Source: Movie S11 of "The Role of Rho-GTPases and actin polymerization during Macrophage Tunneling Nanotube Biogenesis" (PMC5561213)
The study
The authors use cultured mouse macrophages (RAW/LR5, a subline of RAW 264.7) to study tunneling nanotubes, long thin membrane tubes that connect cells above the substrate. They test how regulators of the actin cytoskeleton, including the Rho GTPases Cdc42 and Rac1, relate to these structures.

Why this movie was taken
It is one of three matching movies (vehicle control, Cdc42 inhibitor, Rac1 inhibitor); this is the Rac1 inhibitor one. Cells stably express GFP-CAAX, which labels the plasma membrane. After quick attachment they spent 4 h in growth medium with the inhibitor 6-thio-GTP (10 µM), then were filmed live at 37 °C with a 60X objective. Two panels show the same field: DIC on the left, GFP on the right, apparently in inverted grey (dark = more signal). By the methods, frames are 10 s apart for 10 min. No clock or scale bar is visible in the frames viewed. The authors call off-substrate extensions reaching at least 8 µm "TNT-like".

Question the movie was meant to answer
What do the cell edge and any thin membrane extensions do over 10 min in cells treated with a Rac1 inhibitor?

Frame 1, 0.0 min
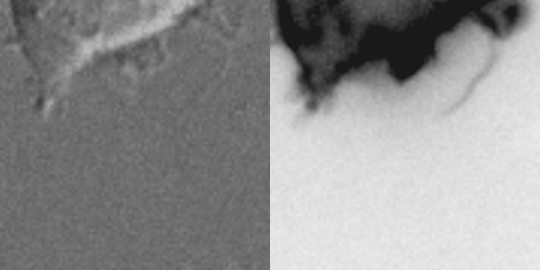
A macrophage edge fills one corner of the field, its plasma membrane marked by GFP-CAAX, a lipid-anchored reporter that shows where membrane is but not whether actin lies beneath it. In macrophages generally, Rac1 works through the WAVE complex and Arp2/3 to build branched actin that pushes out lamellipodia and ruffles, while Cdc42, acting partly through WASP, supports finer protrusions. Tunneling nanotubes are actin-containing membrane tubes that may grow from such protrusions or be drawn out as touching cells separate. After 4 h in 6-thio-GTP, which hampers Rac1 activation, the question is what protrusive activity remains.

The cell still has an elaborate edge. It tapers at one corner into a short, blunt-tipped process, and farther along bears a broad wedge where GFP signal is strong and DIC shows lumpy relief, probably folded or thick membrane. Beyond the wedge, a single thin, faint process arcs away and fades out without reaching another cell. Its curve suggests it is not pulled taut; it could be a filopodium, a retraction fibre or a TNT-like extension. One focal plane without a scale bar cannot establish its height or the 8 µm criterion, and a still frame cannot show whether these structures are growing.

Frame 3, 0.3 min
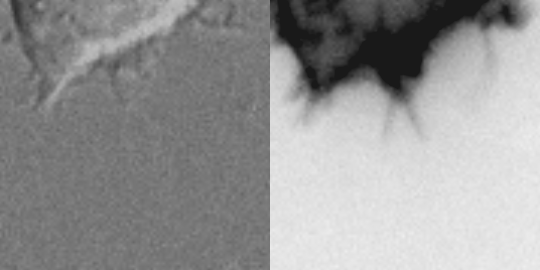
The cell's fine protrusions reorganise within about 20 s, so this edge remains highly dynamic despite the Rac1 inhibitor. The arcing process changes course between successive frames: its far part no longer reaches in front of the wedge, and only a fainter, straighter stretch hangs from the edge. This swing argues against the retraction fibre suggested earlier, which would normally stay pinned to the substrate. A free filopodium or TNT-like extension fits better, although its apparent shortening could be retraction or tilting out of focus.

Meanwhile the wedge narrows toward its tip and shows thin, straight processes: first one slanting outward, then two in a V. The slanting one may have pivoted into the V or been replaced. Their straightness suggests bundled actin, perhaps built by formins or Ena/VASP with less dependence on Rac1, but GFP-CAAX shows only membrane. Their sudden appearance may combine growth with movement into focus. None contacts another cell.

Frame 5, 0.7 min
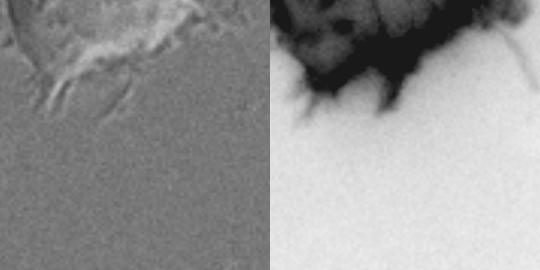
The cell replaces its two thin, straight processes with a broader membrane fold. Within 10 s the V is gone, leaving a thick GFP-CAAX point with a faint trace beyond it; by 0.7 min that point has leaned toward the tapered corner and its tip is blunt. In DIC, the spike becomes a curved ridge, and a second ridge appears beside the tapered process. These look like ruffles seen nearly edge-on. In RAW macrophages, "tent-pole" ruffles have actin-rich struts that raise a veil between them and can twist together; the V may have been such struts, though retraction and a separate fold would look similar. Ruffling here would imply incomplete Rac1 inhibition or other inputs such as Rac2.

The arcing process nearly vanishes at 0.5 min, then a straight one slants outward from about the same base to the field margin. If it is the same process, its earlier shortening was probably tilting out of focus. Any partner lies out of view.

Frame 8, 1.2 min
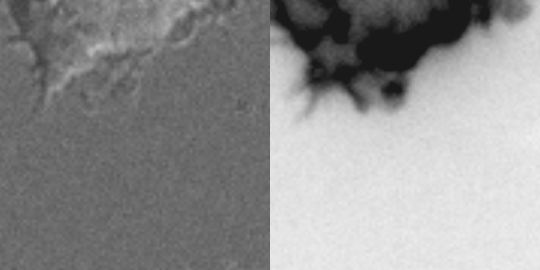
The macrophage turns its leaning membrane point into a compact knob and raises a new strut beside it. By 0.8 min the point has rounded at the end of a paler neck; by 1.0 min it sits closer to the cell body. Its dense GFP-CAAX signal fits a fold crumpling or twisting on itself, though a bleb is possible. A hollow macropinosome would more likely show a pale centre.

A straight process appears between knob and tapered corner within 10 s, then by 1.2 min is shorter, thicker and leaning toward the knob, with fainter membrane now filling the gap. This strengthens the tent-pole ruffle reading: probably an actin-stiffened strut with a veil beside it, which DIC shows as curled ridges. Some ruffling machinery therefore seems to remain active.

The far process disappears, returns briefly as a faint short trace, and is lost again, so it is unlikely to be a stable bridge. The tapered corner keeps its short process, perhaps anchored to the substrate.

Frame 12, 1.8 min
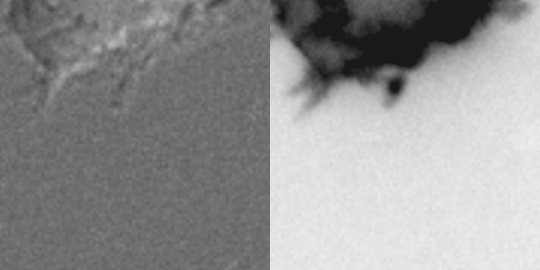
The macrophage takes back the newer strut and its veil while keeping the knob, which becomes part of a slender process. The strut blunts by 1.3 min and sinks into a low ledge by 1.5 min, and the curled DIC ridges go with it. Collapse within about 20 s fits ruffle actin disassembling or being drawn rearward, though the fold could also have tipped out of focus.

The knob barely moves. By 1.5 min it bears a pointed extension that narrows at 1.7 min, then is shorter and blunter at 1.8 min; DIC shows a straight process there. This weakens the bleb reading. The knob is now more likely a membrane-rich swelling or twist in an actin-supported process, or a stretch seen nearly end-on. Paler membrane bounded by darker strands joins it to the cell, perhaps a remnant of the veil.

The tapered corner keeps its small fan of fine processes. None reaches another cell in view, so the edge is remodelling without forming a visible bridge.

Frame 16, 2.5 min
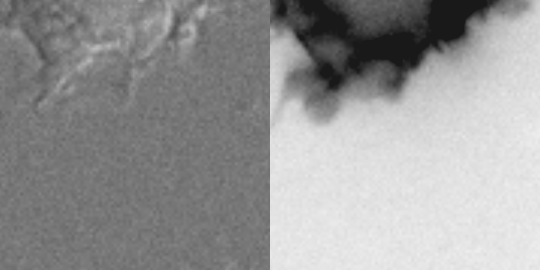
The macrophage shifts from a knobbed, slender process back to broad membrane folds. At 2.0 min the dense GFP-CAAX knob is still there; by 2.2 min it has thinned into a hooked process continuous with the cell edge. It was therefore a temporary fold or twist rather than a lasting swelling, and probably opened out or turned in the focal plane. Ten seconds later, paler membrane fills the hook's concave side, as if a veil were spreading beside an actin-stiffened strut. This again fits tent-pole ruffling, but no vesicle visibly closes.

The tapered corner's fine processes broaden, and at 2.5 min a smooth, rounded lobe bulges there. It may be a thin ruffle or a bleb, in which pressure pushes out membrane that has parted from the cortex. A bleb would not require Rac1-driven actin. DIC shows curved ridges but no clear outline around the lobe, so out-of-focus membrane could also look this rounded. On the corner's outer side, one process draws out between 2.2 and 2.5 min into a thin strand that runs to the edge of the field, so neither its full length nor any partner can be seen.

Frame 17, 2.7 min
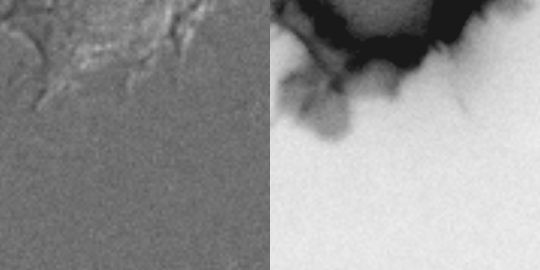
The macrophage enlarges the rounded lobe at its tapered corner within about 10 s, pushing it farther out and joining it to a second pale lobe alongside. The dense GFP-CAAX folds at its base shrink and fade at the same time, so stored membrane may be unfolding into the lobe, though a focus shift could contribute. Its signal is even, without a distinct dark rim, and DIC shows no bulging outline. This favours a thin ruffle or veil over the bleb suggested earlier, and the darker strand along one side could be a strut or an overlapping fold. A bleb outside the DIC focal plane is still possible.

The hooked process beside it loses its dense edge and shortens, so protrusion and withdrawal occur side by side. Farther along, a faint, thin process reappears, pointing outward from near a new DIC spike. Like its predecessors, it ends without a visible partner.

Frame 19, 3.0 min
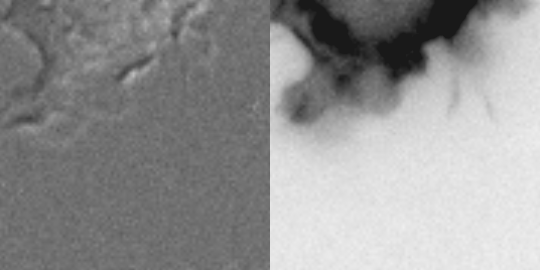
The macrophage spreads the lobe at its tapered corner into a broad veil, then partly folds it within about 10 s. At 2.8 min the lobe has become an angular sheet bordered by a straight, GFP-CAAX-dense strand running to a point. A pressure-driven bleb would tend to stay round, so this further weakens the bleb reading and favours a tent-pole ruffle, with actin probably stiffening the strand.

By 3.0 min the strand is drawn into a dense, rounded knob and the veil has faded to a haze. DIC still shows a wavy margin there, so some of the sheet probably persists, thin or tilted out of GFP focus, rather than being fully retracted. Next to it, a blunt process broadens into a new rounded lobe, perhaps the next ruffle. No macropinosome is seen to seal.

Farther along, the thin, kinked process is joined by a second one, barely visible at 2.8 min and clear by 3.0 min. Both end freely, so filopodia-like protrusion continues without a visible bridge. Near their bases DIC outlines a rounded lobe with only hazy GFP-CAAX signal, so another ruffle or bleb probably lies out of focus there.

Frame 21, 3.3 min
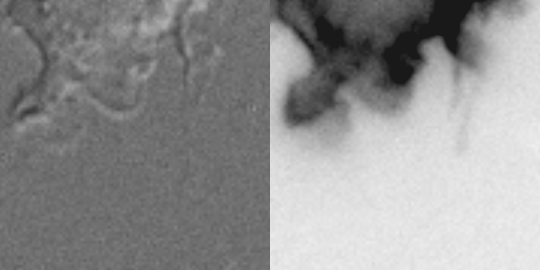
The macrophage raises a second ruffle-like lobe between its tapered corner and the dense wedge. By 3.2 min the blunt process seen earlier has broadened toward the wedge, and DIC shows a new wavy ridge at its front. Ten seconds later the ridge is a smooth arc and a sharp cleft separates the lobe from the corner. The wavy start and broad base favour a sheet pushed out by actin, probably branched, but the rounded outline now seen in DIC keeps a bleb possible here.

At the corner, the knob's GFP-CAAX-dense membrane first gathers into a crescent at its tip, then spreads through a wider fold. The pale veil beside it persists, supporting the idea that it was not fully retracted.

Farther along, the two thin processes converge: the outer one appears to swing inward until they run nearly parallel, one reaching farther than before. Such sweeping suggests free, probably unanchored processes, although replacement within 10 s is possible. Neither meets a visible partner.

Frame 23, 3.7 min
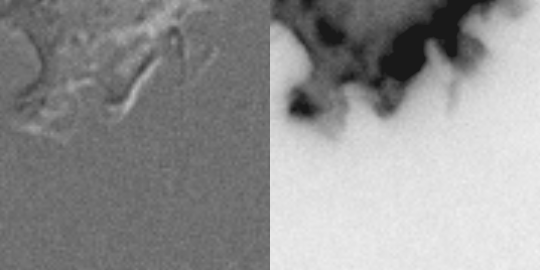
The macrophage folds its second lobe into a straight-edged ridge, much as it did with the first veil. The lobe narrows and gathers GFP-CAAX at its tip by 3.5 min; by 3.7 min it is a wedge, with a straight DIC ridge along the side facing the dense membrane. A pressurised bleb would be expected to stay round, so this weakens the bleb option left open here and favours a ruffle with a probably actin-stiffened edge.

At the tapered corner, the broad fold contracts again into a dense knob while its pale veil persists. DIC shows a nearly circular curl there at 3.5 min, resembling a macropinocytic cup, but 10 s later it has opened into an angular margin and no vesicle is seen to seal.

Farther along, the two thin processes give way to one long, bent process, then a short, faint stub. Retraction or tilting out of focus could explain this loss. Beside its base, a new membrane lobe thickens, so protrusion continues locally without a visible bridge.

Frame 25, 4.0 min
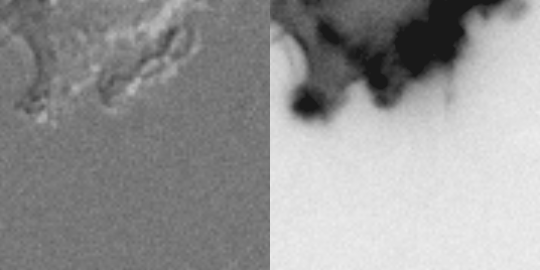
The macrophage withdraws its outer veil and packs its ruffles closer to the cell body. At the tapered corner, the pale sheet shortens by 3.8 min and is gone by 4.0 min, leaving a compact GFP-CAAX-dense knob. The DIC margin pulls back as well, so this is probably true retraction rather than the focus loss suspected for the first veil. Ruffle actin may be disassembling or flowing rearward, with the membrane crumpling into the knob.

The second lobe stays as a short wedge, but its straight DIC ridge buckles within 10 s into paired wavy ridges enclosing pale ovals. These could be closely folded ruffles or small macropinocytic cups; no closure is seen, and saturated GFP signal hides their inner structure. Dense membrane also fills the cleft farther along and absorbs the new lobe there.

The thin process keeps roughly the same base and remains short and faint, without a visible partner.

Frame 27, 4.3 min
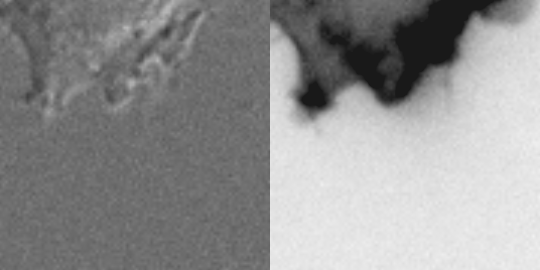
The macrophage builds the short wedge into a paired fold around a paler pocket. At 4.0 min GFP-CAAX is dense mainly on the side facing the tapered corner; by 4.2 min a darker rim appears around the tip, and by 4.3 min a second dense arm joins the first there. DIC shows a small loop at the tip and a newly scalloped ridge beside it. Two ruffles may be meeting, or a macropinocytic cup may be forming. The pocket gives the cup idea some support, but no vesicle is seen to seal or move inward.

The corner's knob stays compact and draws slightly inward, while a pale fringe and a faint, short trace emerge at its tip, so protrusion may be restarting there.

The thin process holds its base and direction, steadier than its predecessors, as haze spreads beside it, perhaps an out-of-focus veil. Farther along, a smooth lobe enlarges, either ruffle or bleb. No bridge appears.

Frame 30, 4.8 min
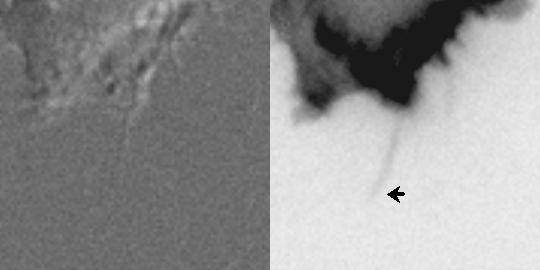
The macrophage brings out a long, thin process beside its wedge, the clearest TNT-like candidate so far and the one the authors mark with an arrow. At 4.5 min GFP-CAAX shows only a short segment beyond the wedge, but DIC already shows a faint line running to it from a small ridge on the wedge's far flank; neither channel shows it 10 s earlier. Most of this process was therefore probably already there, above or below focus, and tilted into view, which makes an off-substrate position plausible. By 4.7 min a continuous GFP-CAAX process meets the wedge near its tip, its base having moved toward the tapered corner, and its free end lies slightly farther out at 4.8 min, so real growth may now add to the tilting. The ridge at its first base suggests that an actin-stiffened ruffle strut gave rise to it.

Meanwhile, the wedge's pale pocket fills with dense signal and its tip squares off. The folds probably collapsed together, although a hidden macropinosome cannot be excluded. The corner's knob loosens into paler membrane. Beyond the wedge short spikes roughen the edge, and the earlier thin process stays in place, very faint.

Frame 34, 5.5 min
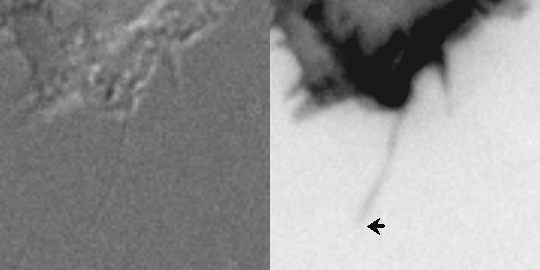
The macrophage lengthens its TNT-like process by roughly a third, mostly between 4.8 and 5.2 min, after which the tip nearly stalls. Because the already continuous process advances by similar steps every 10 s from a steady base, real growth now looks likelier than tilting into focus alone. Its free end and gentle bend argue against it being drawn out by a departing partner; polymerising bundled actin may be pushing it, perhaps through formins, though GFP-CAAX cannot show this.

A GFP-CAAX-rich swelling appears near the base at 5.0 min, shifts slightly outward by 5.2 min and is gone by 5.3 min. It could be a membrane fold flattening into the growing process, or a vesicle; so brief a shift does not establish transport.

Farther along, the scalloped edge smooths into an arch while the thin process seen there since about 4 min thickens at its base into a tapered spike, also visible in DIC. Its far end has hardly moved, so this is one lasting protrusion being reinforced, perhaps a strut or a fibre attached to the substrate. The corner's knob disperses into short, pointed processes. Despite the inhibitor, this cell can still extend a long process.

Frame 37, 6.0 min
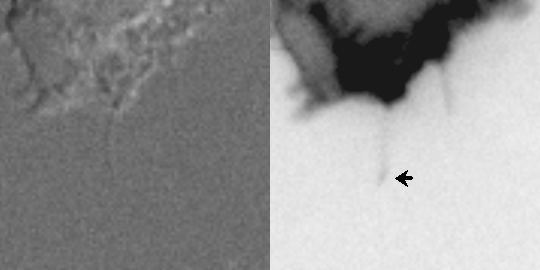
The macrophage begins to take back its TNT-like process, which loses about a third of its visible length, mostly between 5.5 and 5.8 min, before its tip nearly stalls. The shaft almost disappears from GFP-CAAX at 5.8 min while a short, angled tip segment stays visible, so the process probably bows out of the focal plane, which again suggests it is off the substrate. When the shaft returns faintly at 6.0 min, the tip has not moved back out. Real retraction is therefore likely, with tilting exaggerating it. If actin bundles support the process, rearward flow or disassembly may now outpace polymerisation at the tip.

The base of the process shifts toward the tapered corner as the wedge's blunt end narrows to a point. The shaft no longer slants toward the corner but points almost straight out, so remodelling folds at the base may be reorienting it. Its tip is still free, and no bridge forms.

The neighbouring spike keeps its length while its thick base slims, perhaps as the membrane fold around a strut withdraws. Dense folds at the corner fade as well.

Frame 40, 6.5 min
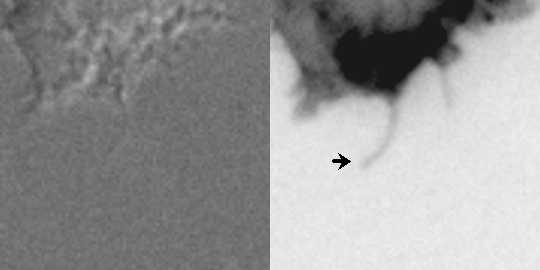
The macrophage stops taking back its TNT-like process and instead flexes it. Although the tip ends nearer the cell, the length along the shaft stays about the same, because the process has curved and its base has drawn inward with the retreating wedge. It bows toward the tapered corner near its base at 6.2 min, nearly straightens by 6.3 min, then within 10 s its outer half hooks toward the corner. This reversal of bend and the sweeping tip suggest a flexible, free process without a firm substrate anchor. The shaft's stronger GFP-CAAX signal probably reflects its return to the focal plane. Twisting or buckling of an actin core, as described in filopodia of other cells, could bend it, as could movement at its base or fluid drag; membrane signal cannot distinguish these.

The neighbouring spike holds its length while new small folds roughen the edge beside its base. The corner's inner dense fold fades, so remodelling continues around both processes, still without a bridge.

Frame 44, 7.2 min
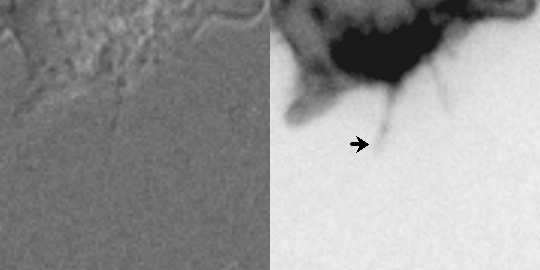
The macrophage unhooks its TNT-like process within 10 s, and its visible length drops by about a quarter, then barely changes. Its tip swings back away from the tapered corner, so the hook was a passing bend. Part of the loss may be true retraction, part tilt out of focus.

A GFP-CAAX-rich swelling sits at the tip at 6.8 min, lies slightly behind it at 7.0 min, and by 7.2 min is a small spot well back along the shaft, with fainter membrane beyond. It could be a fold or kink carried rearward, as actin flow carries material in filopodia of other cells, or an inward-moving vesicle. Three frames cannot exclude a shifting focal crossing.

The neighbouring spike persists while the fold beside its base flattens. At the corner, ragged points merge into a rounded lobe, and farther along a smooth lobe gains a sharp DIC margin. Either lobe could be a ruffle or a bleb, so broad protrusion continues, still without a bridge.

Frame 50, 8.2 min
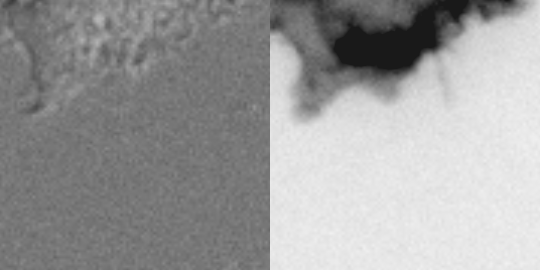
The macrophage takes back its TNT-like process, about three minutes after it came into view, and puts a broad fold in its place. The process loses about two-fifths of its visible length by 7.3 min and is a small stub by 7.5 min. The DIC line vanishes too, and dense membrane at the base draws inward, so real retraction is likely. Such a fast loss may need more than steady rearward actin flow: the core may have buckled or disassembled, letting membrane tension reel the tube in, or the remainder tilted out of focus. At 7.3 min a fainter second strand beside the shaft suggests a loop or a fold at its base.

From 7.8 min the stub widens into a pale lobe, probably a veil, so the site still protrudes. The corner's rounded lobe becomes angular with a sharp DIC ridge, favouring a ruffle over a bleb. Farther along, the smooth lobe withdraws into a scalloped edge. The neighbouring spike persists, so the collapse was local. The retracted process never formed a visible bridge.

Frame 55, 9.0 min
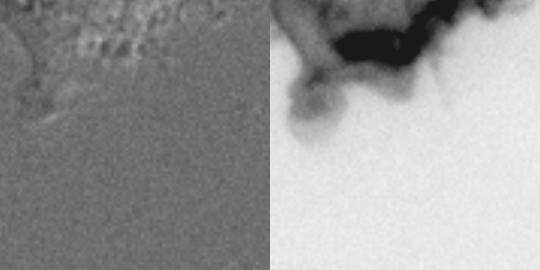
The macrophage now puts most of its visible protrusion into broad sheets, and no long process regrows where the TNT-like one was lost. The angular fold at the tapered corner rounds up by 8.7 min, then sends out a paler apron, pointed at 8.8 min and rounded by 9.0 min, as GFP-CAAX-dense membrane gathers at its neck. The narrow neck and round front revive the bleb option. However, the stepped signal, passing point and shifting DIC ridges rather than a full round outline fit a ruffle veil better, with two membrane layers probably overlapping in the denser part.

The lobe at the old process site broadens and shifts toward the neighbouring spike. That spike keeps most of its reach but fades, while short points appear at its base, so its surrounding fold may be breaking up. Within the thinning dense wedge, a small pale gap opens at 8.8 min and persists. It could separate two folds or be a macropinosome; no closure is seen.

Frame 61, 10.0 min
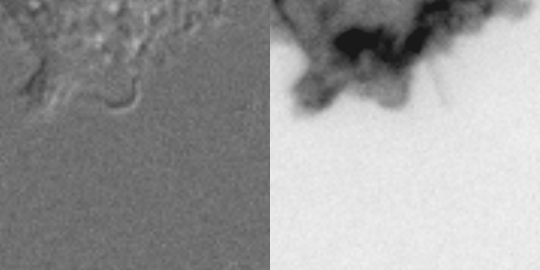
The macrophage draws in the apron at its tapered corner and swells a rounded lobe at the former TNT-like site. By 9.3 min the apron has shrunk to an angled point, which thickens and then withdraws by 9.8 min into a compact knob; such folding again favours a ruffle there. The other lobe rounds up mainly between 9.5 and 9.8 min, with even GFP-CAAX signal and a full DIC arc. This is the strongest bleb candidate so far, though its squarer outline at 10.0 min keeps a ruffle possible.

The wedge's pale gap looks ring-like at 9.8 min, then opens into a cleft as the dense membrane splits. Separating folds now look likelier than a macropinosome. The neighbouring spike persists, faint, with its outer end in nearly the same place since about 4 min although its base has shifted. This suggests that it is held at its outer end, probably by the substrate, unlike the sweeping TNT-like process.

Over 10 min, this inhibitor-treated cell keeps ruffling and extends one prominent, transient TNT-like process without a visible bridge. No other cell came into view along that process's path, so the missing bridge cannot be put down to Rac1 inhibition.

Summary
Macrophages build edge protrusions by pushing out membrane with actin: branched networks, often Rac-driven, support ruffles, and bundled filaments support thin processes. GFP-CAAX reports only the membrane, so actin's role here is inferred. During the first 4 min, this Rac1 inhibitor-treated cell repeatedly raised folds and veils at its tapered corner and central wedge, then crumpled them into dense knobs; most early thin processes came and went within tens of seconds. Around 4.0–4.3 min the wedge folded around a pale pocket. Beside its tip a long, thin process came into view at 4.5–4.7 min, lengthened until about 5.2 min, shortened by 6.0 min, flexed at 6.2–6.5 min and collapsed by 7.5 min. Probable growth and retraction were mixed with tilting through focus. A short neighbouring spike kept its outer end in place from about 4 to 10 min, while broad lobes took over the former site and corner. No process formed a visible bridge.

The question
The movie answers this partly. In this inhibitor-treated cell, the edge keeps folding, spreading and withdrawing (2.5, 4.0 and 10.0 min). It produces one prominent TNT-like process, seen at 6.0 min with the authors' arrow, which remains visible for about 3 min and ends freely. Its flexing and passage through focus make an off-substrate position likely, but one focal plane cannot prove it, and without a scale bar its length cannot be checked against 8 µm. Other thin processes are brief (0.0 and 3.3 min), apart from the lasting spike, which is probably held by the substrate (4.0 and 10.0 min). In the matching vehicle movie the edge also ruffles, and a process rising beside a dense fold reaches a neighbouring cell by about 3 min and stays joined for several minutes. Here no neighbour lies in the visible path, so the missing bridge is not evidence of inhibition. Single cropped fields, with no measure of Rac1 activity, cannot show what the inhibitor changed.

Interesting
First, the TNT-like process arose beside a folded ruffle: at 4.5 min DIC traces it to a small ridge on the wedge's flank, and by 4.7 min it meets the wedge near its tip. A ruffle strut may thus become a tube precursor; RAW 264.7 cells do form filopodia-like "tent-pole" extensions [PMC8355319]. The lineage is uncertain because the process probably entered focus partly formed. Fast volumetric imaging of membrane and F-actin could trace it.

Second, the process lost most of its length between 7.2 and 7.5 min while its neighbour persisted, suggesting local failure of an actin core rather than a cell-wide change. The neighbour may simply be anchored. I am moderately confident of retraction, less of its cause. Imaging F-actin with a membrane-tension probe, with and without formin or myosin II inhibitors, could separate core loss from pulling.

Third, ruffle-like folding continued, and a smooth lobe late on (9.5–9.8 min) looked bleb-like. Residual Rac1, Rac2 or cortical pressure could contribute; in Rac1-null fibroblasts without detectable Rac2 or Rac3, lamellipodia were lost and any Rac family member restored them [PMC3817791]. Continued remodelling is certain, its source unknown. Rac biosensors, Rac1/Rac2 knockouts and cortical actin imaging would test this.

